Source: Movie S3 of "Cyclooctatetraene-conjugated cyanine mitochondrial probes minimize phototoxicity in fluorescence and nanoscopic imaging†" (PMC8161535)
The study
The authors attach a triplet-state quencher, cyclooctatetraene, to cyanine dyes and test how the resulting mitochondrial probes behave in live cells under strong light, next to commercial MitoTracker dyes.

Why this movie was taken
It gives close-up views from a longer super-resolution time-lapse of live COS-7 cells, to look at the behaviour of single mitochondria. The opening frame shows two panels: MitoTracker Red CMXRos (left) and PK Mito Red (right), each a cationic red dye that accumulates in mitochondria according to inner-membrane potential; brighter grey means more dye signal. The later close-up carries no dye label but appears to come from the PK Mito Red panel. Yellow asterisks mark places the authors want viewed. Hessian structured illumination microscopy, 561 nm laser, resolution about 120 nm, 10 final frames per second; the opening frame reads frame 50, 4.9 s. Later frames print frame numbers, and playback may not be one continuous run. Scale bar 2 µm in the first frame, 500 nm in close-ups.

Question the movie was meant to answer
What do the shape and position of individual mitochondria do over seconds near the marked places?

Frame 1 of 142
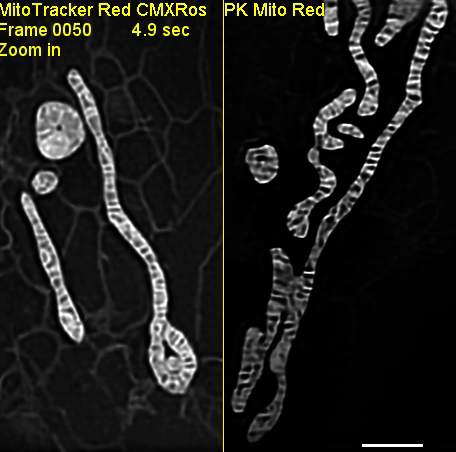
These COS-7 mitochondria have loaded cationic dye into their inner membranes, and most still carry ordered cristae, the folds that house the respiratory chain and ATP synthase. The cristae show as closely spaced bright rungs across the tubules in both panels, with darker matrix between them. Respiration pumps protons out of the matrix, and the resulting potential drives such dyes in. Staining now does not prove that the potential persists: CMXRos binds thiols and stays after depolarisation [PMC11083894], and a related PK Mito dye leaves only partly when potential collapses [PMC9907107]. Normally, motors pull mitochondria along microtubules, the ER wraps and constricts them, Drp1 drives division, and mitofusins and OPA1 fuse outer and inner membranes; cristae remodel throughout.

Excited dye can also generate singlet oxygen, which damages these membranes, so the experiment asks how single mitochondria move and change shape over seconds under strong light.

At 4.9 s the organelles range from long tubules to short fragments. In the CMXRos cell, one tubule ends in a closed loop and a nearby mitochondrion is broad and rounded, with less regular cristae; that could be early swelling, but one frame cannot separate it from prior shape. A faint polygonal web around them is probably ER carrying some dye. In the PK Mito Red cell, tubules bend, narrow locally and meet at a broad junction; whether these sites are dividing or fusing is not yet known.

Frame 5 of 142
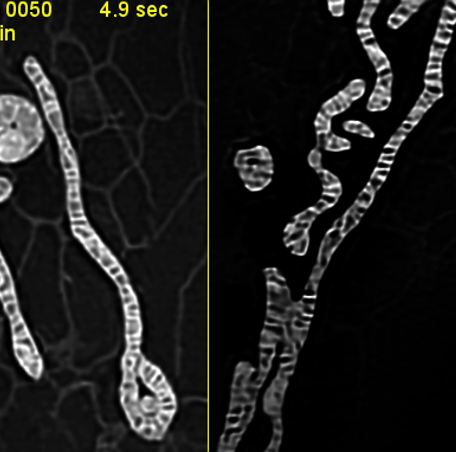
The mitochondria have not moved, divided or fused over this interval. The clock stays at 4.9 s while the view magnifies a single held frame, so their apparent lengthening and spreading apart is enlargement, and it says nothing about swelling or transport in either cell.

The larger view does sharpen what to watch in the PK Mito Red cell. The winding mitochondrion carries a short side branch, and just beyond it a small bead with little visible crista pattern sits between two narrow necks. Such necks could be ER- or Drp1-constricted sites, a recent fusion bridge, or simply a thin stretch of tubule; only later time points can tell. A short separate mitochondrion lies close to the branch without visibly joining it. Further along the network, one broad stretch looks evenly grey rather than runged, probably because its cristae lie flat to the imaging plane or are sparse there.

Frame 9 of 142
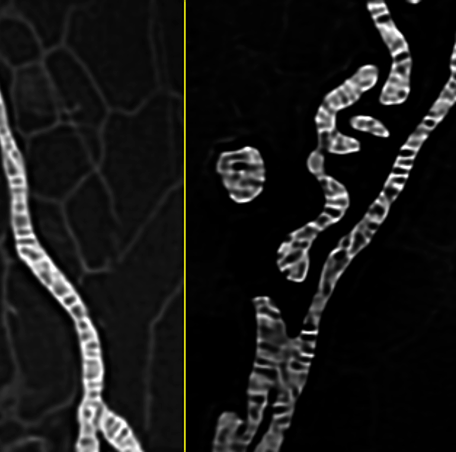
These mitochondria show no new behaviour: the view is still magnifying the same held moment. Even the faint web in the CMXRos cell keeps every junction. If it is ER, whose tubules in other live-cell work slide and rejoin within seconds, that constancy also argues that no biological time has passed. The stable cristae therefore cannot yet be read as resistance to light damage in either cell.

The enlargement is closing in on the winding PK Mito Red mitochondrion, where the bead still appears joined to tubule on both sides. Its outline suggests continuous membrane, but a continuous outline does not show that the matrix is shared, because two organelles pressed together within about 120 nm could look the same. The short neighbour remains separated from the side branch by a dark gap, so the two are close but not visibly fused. That gap and the two necks are the baseline for judging later fusion or division.

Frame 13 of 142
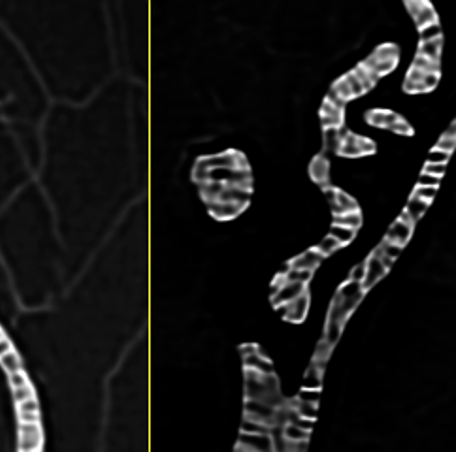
The mitochondria still show no movement, division or fusion. The magnification continues on the same held moment, and each crista, neck and gap keeps its place relative to its neighbours, so this interval says nothing yet about how either cell copes with the light.

The closer view does show how cristae differ along the winding PK Mito Red mitochondrion. They cross its upper arm and middle bend as regular rungs, but at its swollen lower end they run obliquely and branch around larger dark matrix spaces. The bead between the two necks is evenly grey with a slightly brighter edge. It therefore still holds dye, which argues against complete loss of membrane potential there, although some dye can stay bound after depolarisation. Its cristae are probably sparse, tilted, or packed too tightly to resolve at about 120 nm. Whether the bead will pinch off or be drawn back into the tubule remains open.

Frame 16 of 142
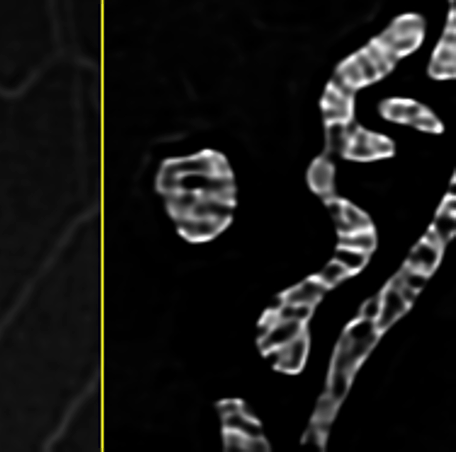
The mitochondria again do nothing new. The same held moment is still being enlarged, and the bead, both necks, the side branch and its separate neighbour keep their relative positions and crista patterns, so fission and fusion remain untested.

The closer view does show that the long tubule beside the winding mitochondrion changes its inner-membrane layout along its length. Regular cross-rungs give way to oblique, branching cristae, then to a stretch with dye mostly along its edges and a greyer interior. A small ring of membrane bulges from the side where the layout changes. It could be a crista curving around a pocket of matrix, a budding outgrowth or a small mitochondrion pressed against the tubule; a still image cannot separate these. Such variation within one organelle probably reflects local crista number and tilt. Because it is already present at this moment, similar irregularity seen later should not automatically be blamed on further light exposure.

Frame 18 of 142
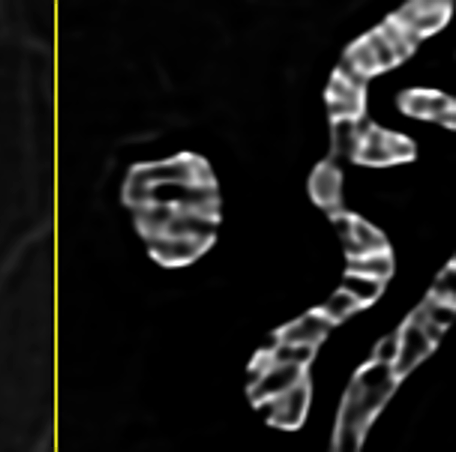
The mitochondria still do nothing new. The same held moment is being enlarged, and every neck, branch and crista keeps its place relative to the others, so no division, fusion or transport can be inferred.

The closer view adds detail on the isolated oval mitochondrion beside the bead. Its inner membrane forms wavy, partly joined cristae running across the organelle, and one pair curves around a dark pocket. That pocket is probably matrix between widely spaced cristae, though a small hole through a curled mitochondrion could look similar at about 120 nm. The oval still holds PK Mito Red along its edge and cristae, which argues against gross swelling with crista loss, so its rounded form alone is not evidence of light damage. A very faint strand curves past one end, possibly ER carrying a little dye, but nothing here shows that it is constricting or contacting the mitochondrion.

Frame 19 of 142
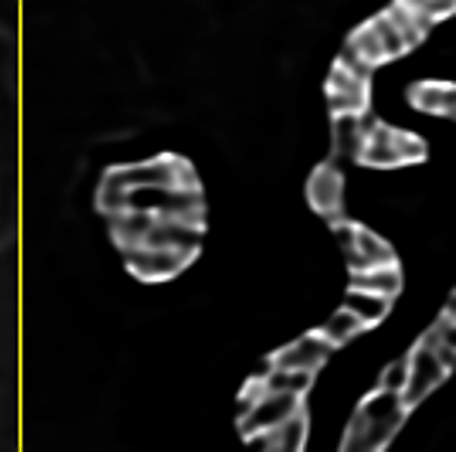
The mitochondria have still done nothing new: the same held moment is being enlarged, and each crista, neck and gap keeps its place relative to its neighbours. No division, fusion or light response can be read from this interval.

The closer view does show that cristae along the lower bend of the winding mitochondrion are unevenly spaced. Two strong rungs span the tubule, and beyond them wider pockets of dark matrix are separated by thinner folds. The strong rungs are probably stacked or edge-on cristae, since each crista brings two inner-membrane sheets close together and so concentrates the dye. On the inner side of the bend, the membrane edge almost vanishes beside some pockets. That need not mean rupture: the boundary there is a single inner-membrane sheet, which may carry too little signal to show beside bright cristae, and the matrix pockets keep their shape. These faint edges should not later be mistaken for new damage.

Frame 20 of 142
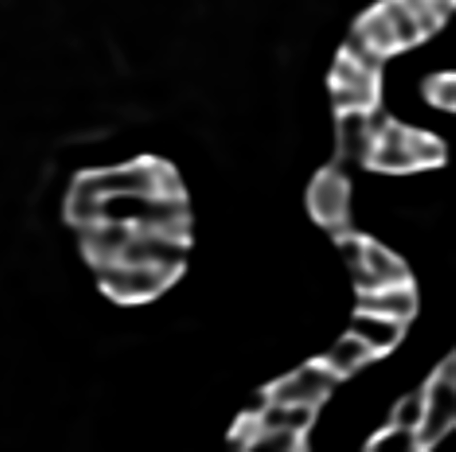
The mitochondria still show no division, fusion or transport. The same held moment is being enlarged, and the necks, cristae and matrix pockets keep their relative positions, so the oval's widening gap from the bead is not movement.

The closer view does show that the bead's two necks differ. Toward the side branch, the tubule has a dark stretch with few visible cristae and only faint edges, and the neck there carries little dye. The opposite neck runs as a brighter grey bridge into the cristae-bearing bend. The dim neck probably contains less inner membrane, though a narrow link lying slightly out of focus would also look faint. In other cells, mitochondrial DNA often sits in crista-poor matrix pockets, and division can occur near it, but no DNA marker is visible here. If the bead later separates, the dim neck is a plausible place to look first.

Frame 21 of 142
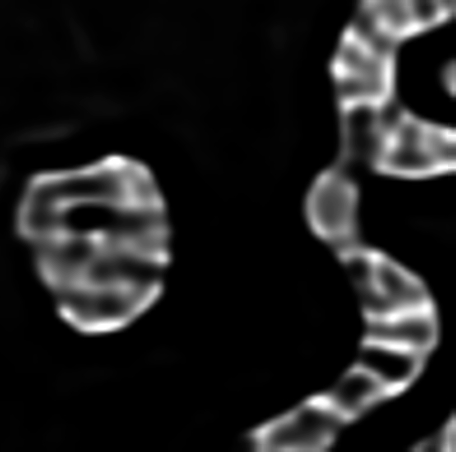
The mitochondria still do nothing new. The same held moment is being enlarged, and the oval keeps every crista, its outline and its distance from the bead in proportion, so neither swelling nor transport has occurred.

The larger view does bear on the oval's dark pocket. It is about as black as the cytosol outside, while most other gaps between the oval's cristae stay dark grey. A small hole through a curled mitochondrion, cytosol held in an infolding, or a wide crista-free matrix space could each look like this. Darkness alone cannot decide, because matrix between the strong rungs of the winding mitochondrion looks almost as black, and image reconstruction deepens gaps beside bright membrane. In HeLa cells, most crista-free matrix spaces hold mitochondrial DNA [PMC6712041], so a nucleoid could sit here, but none is labelled.

In other cells, uncoupled mitochondria that look like rings often prove to be indented cups or discs without a through-hole [PMC5762872]. Here the pocket was already present at 4.9 s, so its cause is unknown; later opening or closing would be informative.

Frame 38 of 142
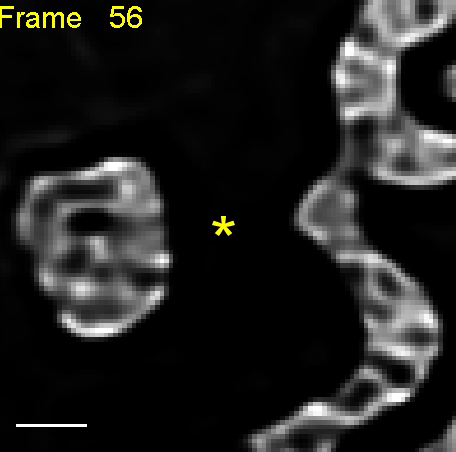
The mitochondria are now seen in living time, and their inner membranes rearrange within about 0.6 s (frames 50 to 56 at 10 per second). In the bend beyond the bead, the upper of the two strong rungs loses definition on the inner side, while membrane signal spreads between the rungs and confines the dark matrix pocket to the outer side. The neighbouring lower rungs persist, so general dye loss is unlikely. Cristae are probably tilting, sliding or joining; in other cells they merge and separate within seconds, with MICOS and OPA1 shaping their junctions. Tilt out of the focal plane could mimic joining.

The bead turns from rounded to pointed, its tip advancing less than 100 nm toward the oval. This could be local pulling, by a motor or an ER tether, or a membrane fluctuation. Both necks persist and the gap to the oval stays wide, so there is no fission or fusion yet. The oval's folds shift, but its dark pocket remains open.

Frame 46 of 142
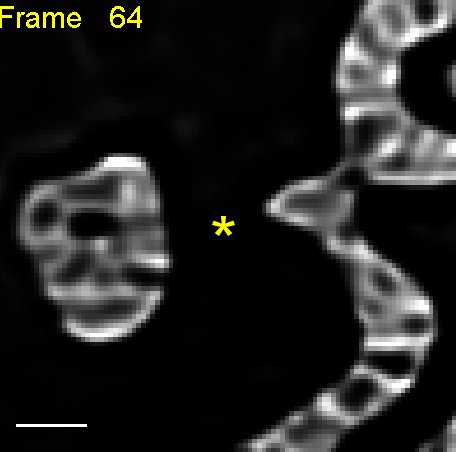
The bead is being drawn out toward the oval mitochondrion, probably by a force acting at its tip. The tip advances steadily by about 0.2 µm in 0.8 s (frames 56 to 64), sharpening into a cone while the base stays joined to the tubule through both necks. Swelling would have rounded the bead, and a random fluctuation would probably have wavered, so the local-pull explanation gains support. The speed, roughly 0.25 µm/s, suits kinesin or dynein on a microtubule; in other cells kinesin-1 pulls thin tubules from mitochondria this way. A moving ER contact or growing microtubule end remains possible, as none of these is labelled.

The oval stays put, and about 0.7 µm still separates the two, so there is no fusion.

In the bend, the lower rung sharpens again and the matrix pocket briefly reopens inward before narrowing, which favours tilting or sliding cristae over permanent joining. The oval's folds close around a second small dark pocket at its far side.

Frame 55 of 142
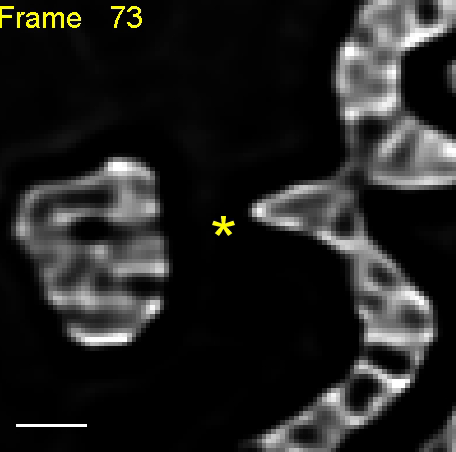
The bead is still being drawn toward the oval mitochondrion, but the pull is slowing. Its tip gains about 0.1 µm in 0.9 s (frames 64 to 73), mostly by frame 70, and then nearly stops. The cone does not recoil, so whatever holds the tip probably remains attached, perhaps working against rising membrane tension. A motor pausing, or an ER or microtubule tether reaching its limit, would look similar. The tip brightens where the two inner-membrane sides converge.

At the base, the brighter neck broadens into the lower bend around a dark pocket, so the pull probably recruits membrane from that side. The dim neck stays thin but intact, and nearly 0.6 µm still separates the cone from the oval: no fission or fusion.

In the oval, the fold that had enclosed the second pocket withdraws, joining that pocket to the neighbouring slot, probably through crista sliding or tilting. The central pocket darkens toward the bead-facing edge, which keeps a cytosolic infolding plausible.

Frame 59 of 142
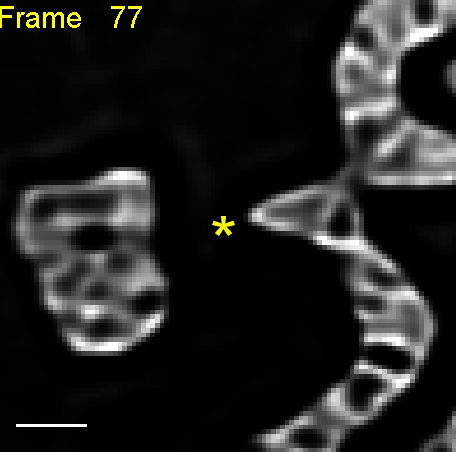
The pull on the bead has stalled but not let go. Over 0.4 s (frames 73 to 77) the cone's tip shifts by no more than a few tens of nanometres, without recoiling. The force at the tip is probably balanced by membrane tension, as with a stalled motor or a fixed ER or microtubule tether. At the cone's base, a fold now clearly separates the dark pocket from the greyer interior, so cristae are still settling behind the halted tip. Both necks persist, and about 0.6 µm still separates cone from oval.

The oval's inner membrane is busier. The dark path from its central pocket toward the bead-facing edge fills with grey, while the lower slot rounds into a pocket behind a thin edge. Shifting cristae around matrix explain both readily, so the previous case for a cytosolic infolding weakens, though a closing infolding would look similar. The oval also slides roughly 50 nm, mostly sideways to the cone rather than toward it, so the two are not converging.

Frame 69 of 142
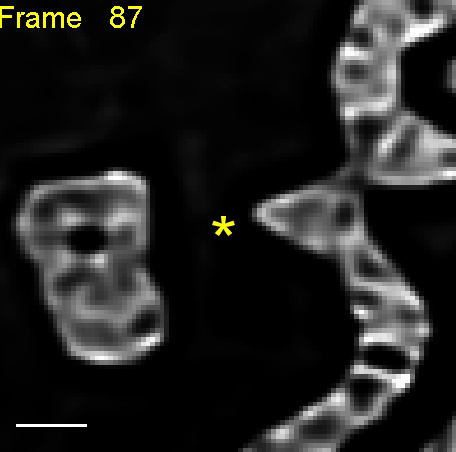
The pull on the bead is easing, although the bead has not let go. Over 1.0 s (frames 77 to 87) its tip dims, blunts and slips back only about 30 nm, while the cone's lower side fills out and the dark pocket at its base shrinks. Membrane and cristae are probably relaxing behind a weakening motor or tether; complete release should have brought faster recoil. Both necks persist, and the gap between cone and oval widens slightly to about 0.7 µm, partly because the oval's facing side draws back.

The oval reorganises more. Its separate lower folds link into one curved fold by about frame 85, which then fades into grey, probably as cristae slide, join or tilt out of focus. Its lower end extends about 70 nm and its outline smooths, a modest reshaping without swelling or division. The central pocket narrows but persists while its surroundings change. That fits a small hole or trapped cytosol, and equally a crista-free matrix space kept open by its contents, such as a nucleoid, so persistence alone does not separate them.

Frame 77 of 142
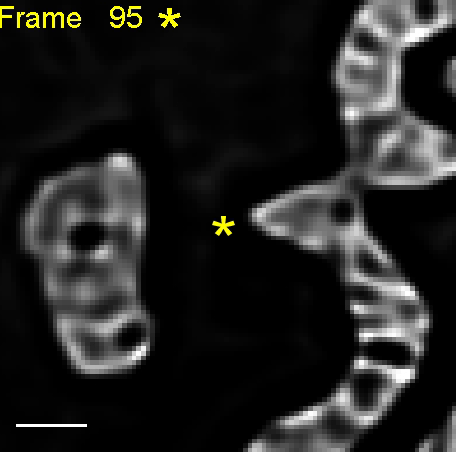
The oval mitochondrion is now being stretched lengthwise and puts out a new protrusion of its own. Its flat upper edge holds until about frame 92, then the bead-facing corner rises roughly 0.1 µm in 0.3 s (frames 92 to 95) and ends in a bright tip. The opposite end had already extended about 70 nm and the lower half narrows, so this is reshaping rather than swelling. Sudden, corner-focused growth suggests a motor or a moving ER contact taking hold; a faint, possibly ER strand passes nearby, but no attachment is resolved. The corner extends along the oval's length, not toward the cone, so the two are not converging.

Inside, the faded curved fold is replaced by a clear rung across the lower end, probably a crista re-forming or tilting into view. The central pocket rounds up as the organelle is drawn out, a change that a hole, trapped cytosol or a crista-free matrix space would all allow.

The cone's tip creeps forward again by no more than about 30 nm and both necks persist, so the earlier easing has stopped short of release.

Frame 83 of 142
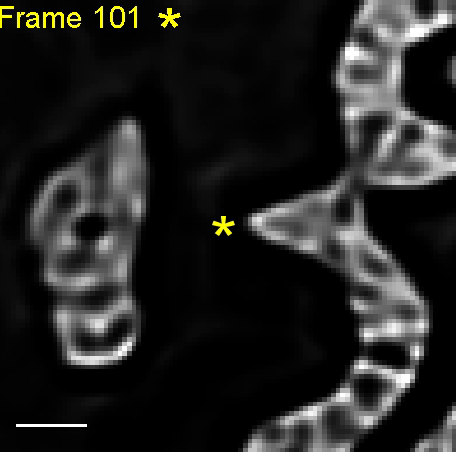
The oval mitochondrion is being drawn out from its bead-facing corner, and its body has begun to follow. The corner advances steadily by about 0.25 µm in 0.6 s (frames 95 to 101), becoming a tapered protrusion. The far end trails by only about 60 nm, so the organelle lengthens and narrows as well as being towed. This sustained advance at roughly 0.4 µm/s strengthens the case for a motor on a microtubule, though a moving ER contact could also pull this fast.

Inside, a clear rung forms above the lower end by about frame 97, leaving a darker band at a shallow waist. Cristae are probably rearranging under tension; membrane remains continuous across the waist, so this is not division. The central pocket stays black and travels with the body, as either a hole or a matrix space would.

The cone's tip sharpens and shifts about 50 nm, mostly sideways, as its lower side straightens toward the bend, suggesting renewed tension. Both necks persist, without fusion.

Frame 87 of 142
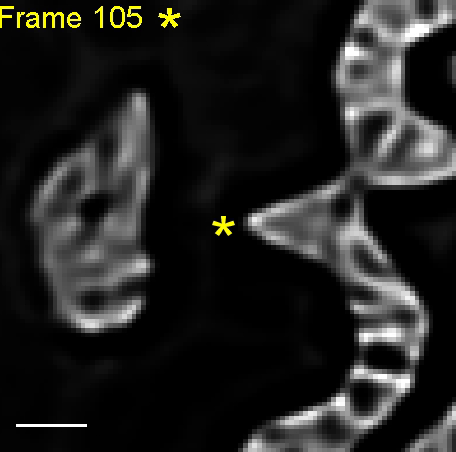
The oval mitochondrion's trailing end now springs after the pull on its protrusion. The tip keeps advancing fairly evenly, about 0.2 µm in 0.4 s (frames 101 to 105), consistent with an ongoing motor- or ER-driven pull. The far end barely moves at first, then covers nearly 0.2 µm between frames 102 and 104 before slowing. That lag and jump suggest elastic recoil after a rear attachment gave way. A faint strand, probably ER, lies just behind the rear, and at frame 103 two thin threads bridge it to the departing membrane before vanishing; they may be the attachment stretching, or a trace of fast motion within one exposure. Overall length first peaks near 1.8 µm and then drops slightly: stretching has given way to towing.

As the rear advances, the waist disappears and the lower body broadens, further evidence against division. A rung tilts toward the cone-facing side, where a dark gap opens behind it; the boundary there may be thin inner membrane rather than ruptured, and fast motion can distort the reconstruction. The central pocket elongates into a slot as nearby folds shift, giving ordinary matrix added weight without excluding a hole.

The cone's tip creeps forward only about 20 to 30 nm and both necks persist, so the recoil is specific to the oval.

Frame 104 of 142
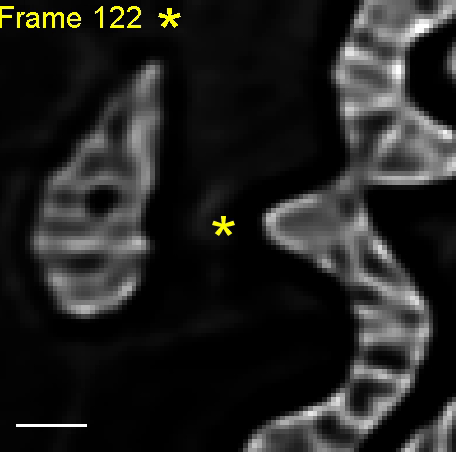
The tether on the bead now appears to give way, at least partly, after a last small gain. The cone's tip first creeps a further 20 to 30 nm toward the oval, reaching its furthest point at about frames 108 to 110. It holds until frame 112, slips back some 90 nm by frame 116, then slows, for a total loss of about 0.15 µm as it blunts. This fast-then-slow retreat fits stretched membrane relaxing once a motor or contact lets go. A faint strand lies just beyond the tip and stays behind; its links to neighbouring strands suggest ER. Contact cannot be judged, because the dark rim around each mitochondrion hides faint signal there. Both necks persist, and the gap to the oval widens to about 0.8 µm, so fusion looks less likely.

The oval is still pulled, but more slowly: its tip gains about 0.2 µm in 1.7 s, while its rear hardly moves until after about frame 117. It lengthens again to about 1.8 µm, so the towing phase was brief.

Its oblique rung straightens into a full cross-rung, and the side gap closes without loss of shape, arguing against rupture. The central pocket rounds up again while nearby cristae re-form, which leaves a hole, trapped cytosol and a crista-free matrix space all open.

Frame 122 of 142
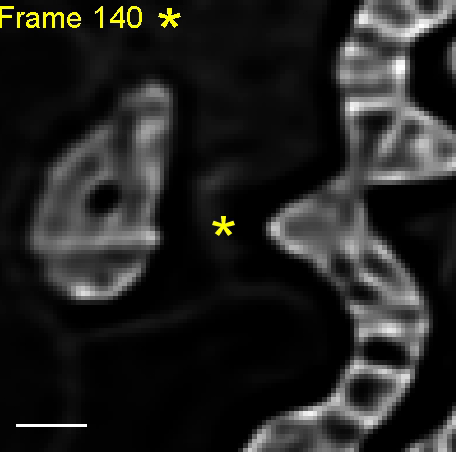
The oval mitochondrion loses its pull and springs back, probably because a motor or ER contact at its tip detached. Its protrusion first gains about 0.15 µm by frame 134 and stalls as a fine point, while the rear follows by nearly 0.2 µm, mostly early. The point is still in place at frame 138, then retreats about 0.3 µm by frame 140 and blunts, with some two thirds of that in one 0.1 s step; the rear slips back slightly. At 1.5 µm/s or more this outpaces the earlier pull several times over, as expected for stretched membrane relaxing. A reverse motor pull is possible but would less readily explain the blunting. At frame 139 a faint thread still runs from the retreating tip along its former path and is gone by 140, either a last membrane tether or a trace of motion within the exposure.

Inside, the upper cross-rungs blur and give way to folds arching lengthwise around the central pocket, while the strong lower rung persists. The pocket survives both stretch and recoil, as a hole, trapped cytosol or a nucleoid-bearing matrix space could.

The bead's cone holds within about 20 to 30 nm and keeps both necks, so its tether release was partial. Faint strands nearby, probably ER, shift and bend without resolved contact; neither fusion nor division occurs.

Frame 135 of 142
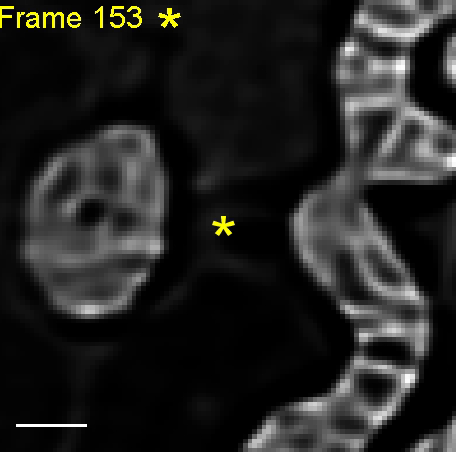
Both mitochondria now relax toward rounder shapes, so the pulls on each have largely ended. In the oval, the protrusion sinks back about 0.3 µm in 1.3 s, fastest by frame 144 and slowing after. The rear extends about 0.1 µm the opposite way and the body widens. Shortening while broadening fits stretched membrane redistributing after its tip detached, rather than swelling or a reverse motor pull.

The bead's cone slips back some 35 nm by frame 144, pauses until about frame 149, then retreats about 0.15 µm more and turns into a smooth bulge. Its remaining tether, whether motor or ER contact, probably let go. The brighter neck broadens into the bend, while the dim neck persists. About 0.9 µm now separates bead from oval, without fusion or fission. Faint strands between them, probably ER, shift without following the bead.

In the oval, the strong rung becomes stepped and a second dark pocket opens beside the central one. Its rapid appearance shows that shifting cristae can create such spaces, giving matrix added weight, although the central pocket stays blacker.

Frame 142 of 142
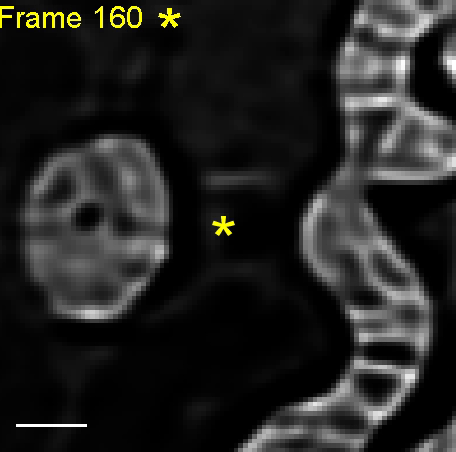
Both mitochondria keep relaxing, so the pulls have ended without uniting or dividing them. Over 0.7 s (frames 153 to 160) the bead's former cone sinks back gradually by about 70 nm into a low, smooth bulge with a continuous inner-membrane rim. The slow retreat suits residual tension dissipating through membrane and matrix. The brighter neck has nearly merged into the bend and the dim neck remains joined, so the bead is being absorbed into the tubule's outline rather than pinched off. About 0.95 µm now separates it from the oval. A faint strand between them, possibly ER, swings without following either.

The oval shortens by roughly 40 nm, mostly at its formerly pulled end. Its strong rung fades into grey except near the bead-facing edge, probably as cristae tilt or disperse. Nearby folds stay sharp, which argues against general dye loss. The central pocket remains black, still either a hole, trapped cytosol or matrix.

